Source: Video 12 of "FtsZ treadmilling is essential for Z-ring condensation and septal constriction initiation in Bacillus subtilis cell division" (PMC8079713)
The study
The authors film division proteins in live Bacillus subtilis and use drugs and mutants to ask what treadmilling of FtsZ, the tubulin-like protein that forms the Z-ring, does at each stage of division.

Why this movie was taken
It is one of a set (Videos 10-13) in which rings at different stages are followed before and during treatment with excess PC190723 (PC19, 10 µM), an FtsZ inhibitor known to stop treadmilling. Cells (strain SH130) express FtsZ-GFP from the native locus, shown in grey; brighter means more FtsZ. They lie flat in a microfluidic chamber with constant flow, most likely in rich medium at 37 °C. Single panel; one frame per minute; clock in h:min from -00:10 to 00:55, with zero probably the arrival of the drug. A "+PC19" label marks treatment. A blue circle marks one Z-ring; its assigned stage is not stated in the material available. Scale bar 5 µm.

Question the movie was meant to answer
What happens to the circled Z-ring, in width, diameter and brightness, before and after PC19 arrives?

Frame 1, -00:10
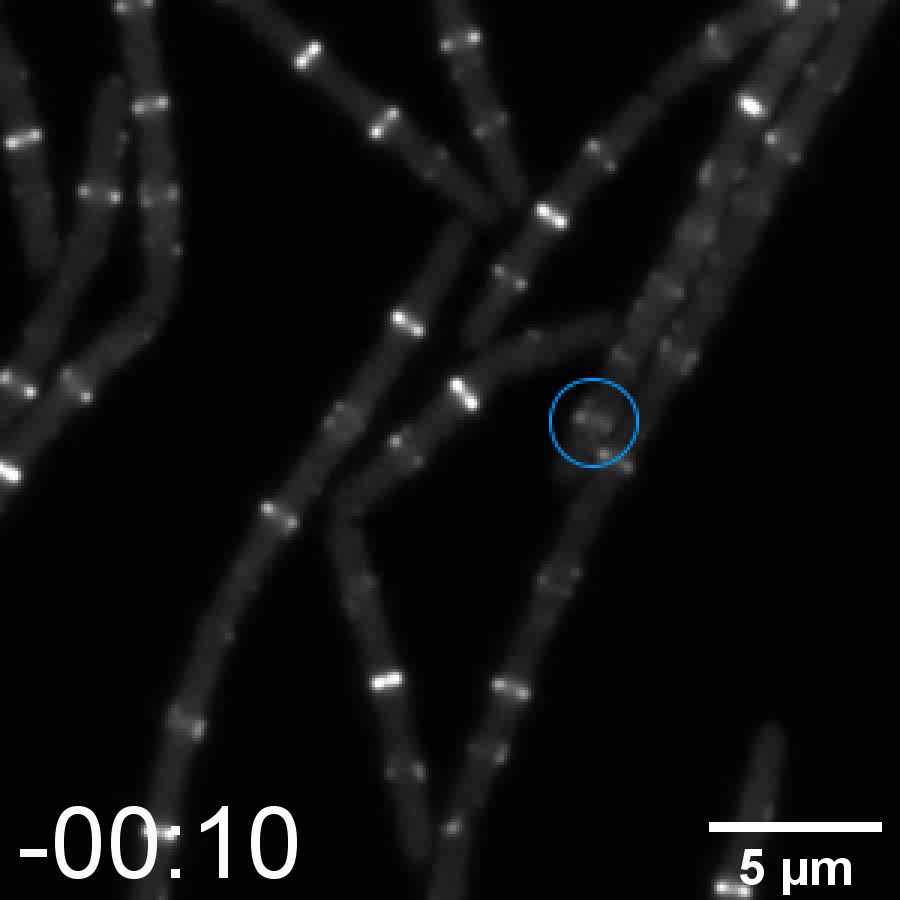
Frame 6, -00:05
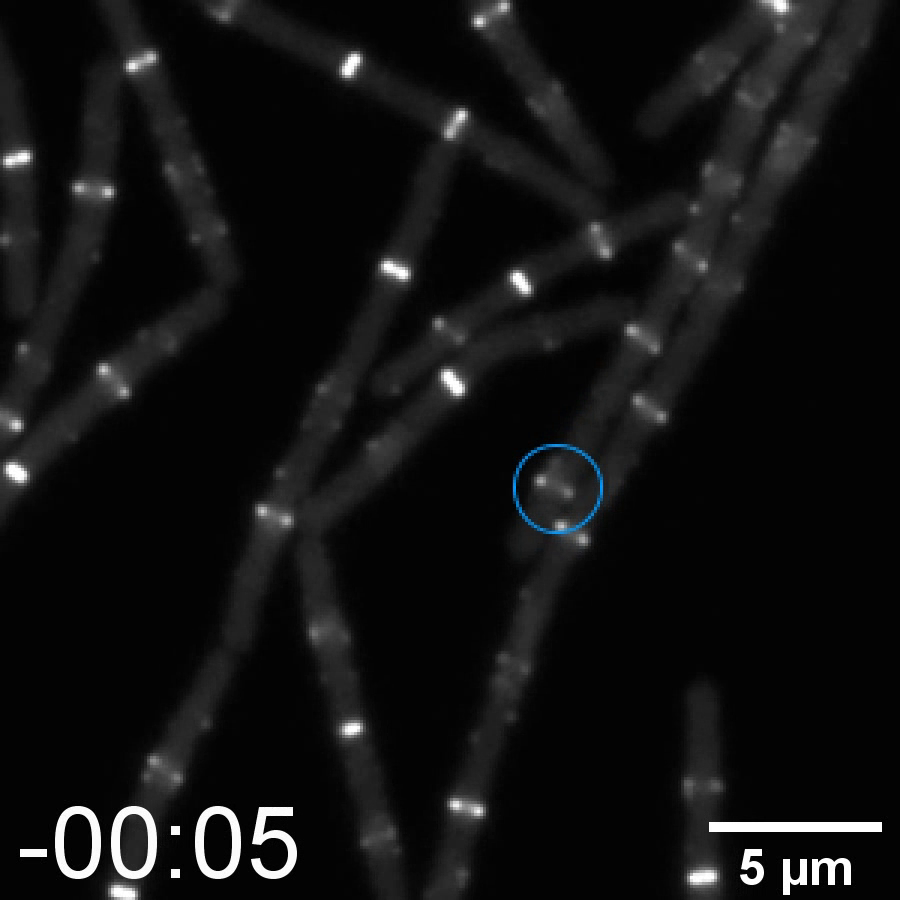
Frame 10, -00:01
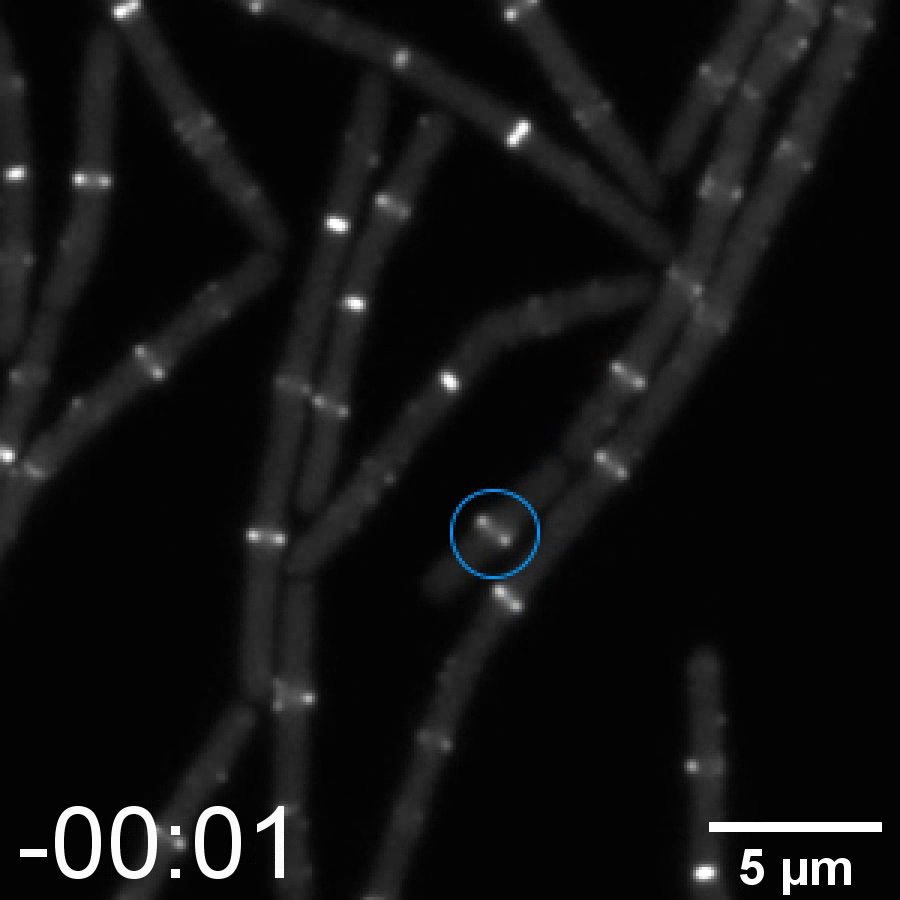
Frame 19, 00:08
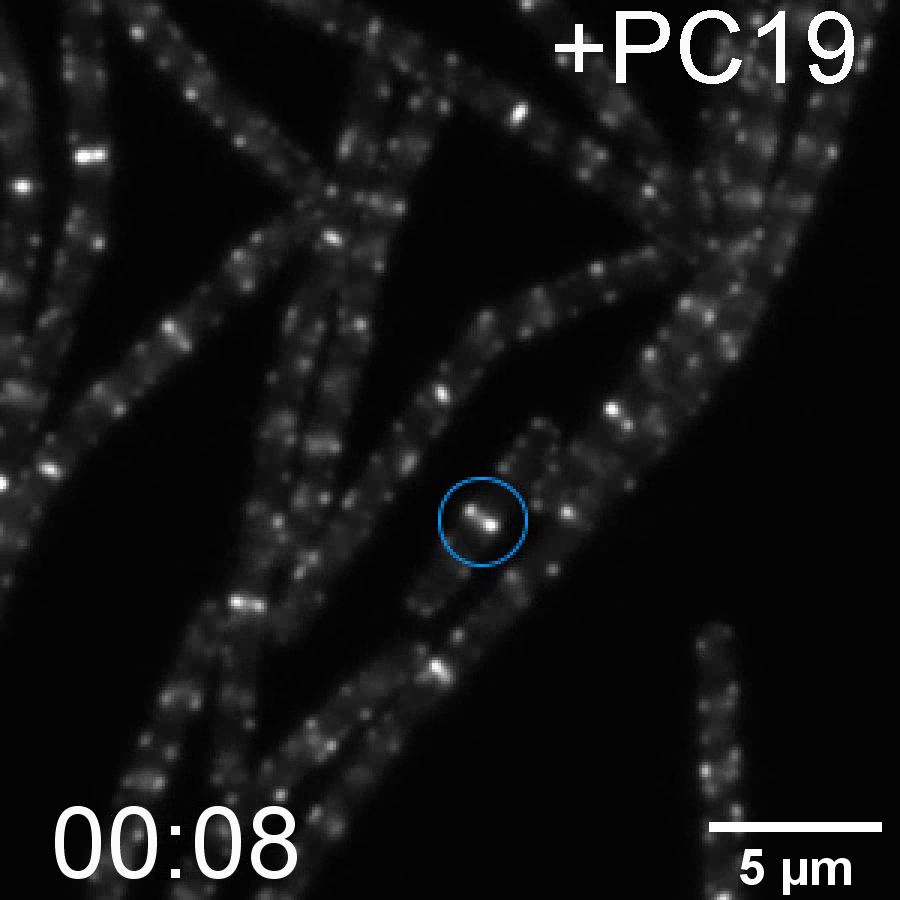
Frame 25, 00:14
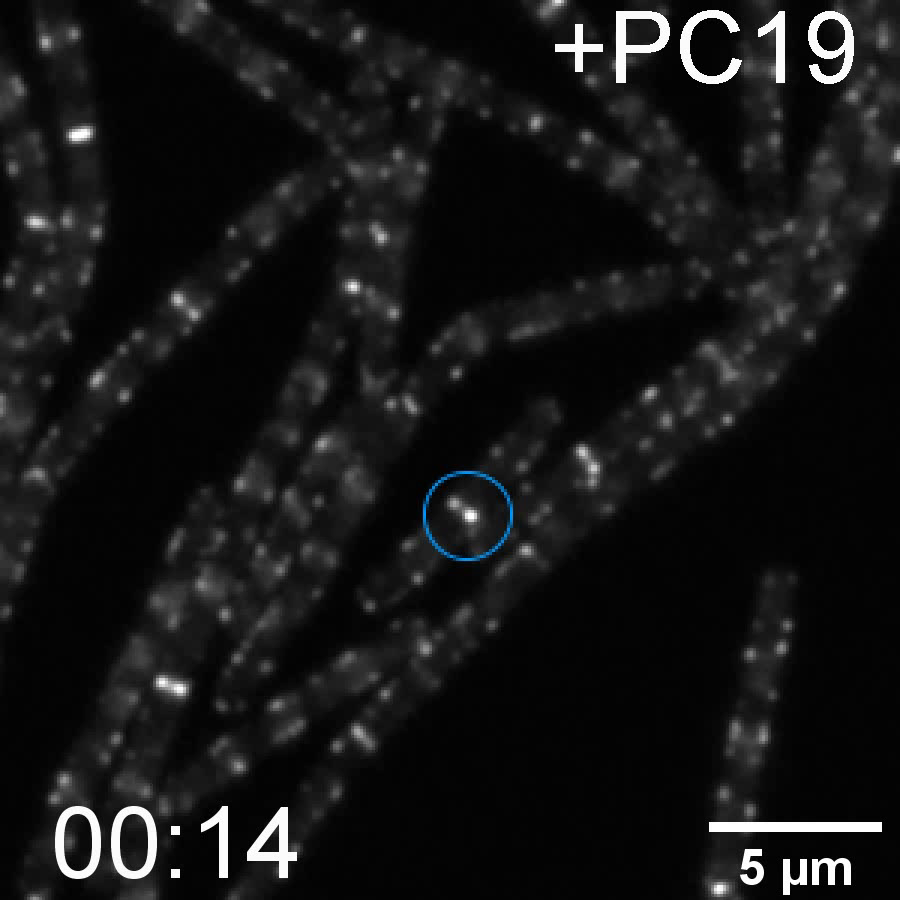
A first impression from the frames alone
Young, already thin FtsZ bands appear to de-condense into broad fuzzy zones within minutes of PC19. Frames: at -00:01 each filament carries a faint but narrow band across the cell. At 00:01 both zones are patchy. At 00:03-00:04 they look like wide, diffuse bands along the cell, and by 00:08 only dim broad remnants stay. The notes report failure to form rings and one ring shrinking to a focus; widening of young bands is a different failure. Inference: condensation may be a maintained state that needs filament turnover, and loss of treadmilling lets lateral packing relax before septal synthesis locks the ring. It could also be dilution of a weak band by newly polymerised foci around it.

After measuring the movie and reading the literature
Thin young bands: no sign they fall apart
Of the two thin young FtsZ bands that seemed to spread out after PC19, one had been just as broad two minutes before it looked thin and the other spread only briefly, and in a wider count none of 13 young bands that had stayed thin became lastingly broad, so the movie gives no evidence that condensed bands fall apart without treadmilling.

Several tests this question needs cannot be run here: raw data, finer time steps, a mock exchange and a second ring marker. Nearly all young bands (22 of 24) also come from one field, because the four PC19 movies show only two fields.

The first reader saw two young, thin FtsZ bands become broad fuzzy zones within minutes of PC19, and suggested that condensation must be maintained by filament turnover.

The pair is easy to find. Band A widens from 475 nm at 00:00 to about 1000 nm at 00:03-00:06, but it had been 970 nm at -00:03 and -00:02. It looked thin while rings in the field were dimming and diffuse cell signal was rising. It went back to its earlier width with about twice the FtsZ signal. Band B was thin beforehand, reached 723 nm when foci appeared beside it, stayed at 535-574 nm for three minutes, and was about 460-470 nm in three of the last four frames measured up to 00:08 (602 nm in the other). It did not fade. So one of the two bands widened lastingly, and that one had just been broad.

A separate automatic sample asks whether thin bands spread in general. Of young bands that were thin at 00:00 and also thin two to three minutes earlier, 0 of 13 became lastingly broad; of bright thin bands, 0 of 28. A second width measure gave 0 of 13, and changing the cut-offs gave at most 1 of 25. Without drug, 16 of 31 young thin bands broadened in a similar wait, against 5 of 24 with drug, though the two groups were not selected in quite the same way.

Some results go against my simplest story. Of 11 bands that had been broad before the dip, 6 stayed narrow after PC19, and the second measure found clear widening in only 1. The contrast between formerly broad and formerly narrow bands vanished with the strictest cut. Return to a former width is therefore shown for band A, not as a rule.

The paper already shows that untreated nascent bands fluctuate strongly (Fig. 1b, Supp. Fig. 4), that nascent zones become fuzzy patches by 5 min of PC19 (Fig. 3a, Supp. Fig. 13), and warns that foci inflate thickness after drug. It plots thickness only at time zero.

My reading is that band A was a fluctuating nascent zone caught at a thin moment, and band B was mainly blurred by new foci. Turnover as the force holding a condensed band together is not supported by these counts. Why rings dimmed just before the drug is untested; they did not broaden then (394 to 382 nm), which argues against defocus, but exchange is known to disturb focus in the authors' other device.

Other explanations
1. De-condensation of condensed bands when turnover stops: about 5% as a general effect. For: B 409 to 723 nm for one frame and 535-574 nm for three. Against: 0/13 and 0/28 lasting, signal not lost (median 1.41 times 00:00 in narrow-before bands).
2. New foci beside an unchanged band: about 20% as the main cause overall, and the likeliest for B. For: foci appear at f12, B re-narrows, and the authors warn of overestimated thickness. Against for A: a filled patch.
3. Chance width fluctuation of a nascent band, with no part played by the dip or drug: part of the best explanation and not separable from it here; 16/31 untreated young bands did this.
4. Overlap of filaments or wrong-site tracking: under 5% for A and B (aligned crops). The automatic sample was not hand-checked band by band.
5. Focus change or bleaching: unlikely as the cause of A's widening, not fully excluded for the dip.

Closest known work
Nearest: PMC8079713 (source, opened). Same strain, drug and device; nascent zones stay diffuse and brighten. What is left beyond it is only the frame-by-frame width of two bands and the count showing no lasting spreading, which is a negative result.
PMC11473364 (opened, passages): model plus B. subtilis data; impaired treadmilling early leaves the ring diffuse, and filament attraction stabilises tight packing. It does not follow a thin band after drug.
PMC5045927 (opened, passages): PC190723 gives many foci and no Z-rings in FtsZ-GFP B. subtilis; not the first minutes.
Adams et al. 2011: known only through the peer review file, not opened. PMC7858058 (Noc): abstract in search only.

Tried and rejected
Freely fitted cell angles failed in crowded frames (mature rings read near 1000 nm) and were dropped; fixed or edge-derived angles gave 350-400 nm for most mature rings. The first count treated overlapping movies as independent and was redone. My first report generalised the return to earlier width; a check weakened that (6/11 stayed narrow; contrast lost at the strictest cut; equivalent width 1/11), so it is now limited to band A. The drug-versus-untreated difference is not read as PC19 protecting bands, because selection differs. A similar contrast fall in the MciZ movie (8.9 to 5.3, then about 8) hints at a handling effect but was not tested.

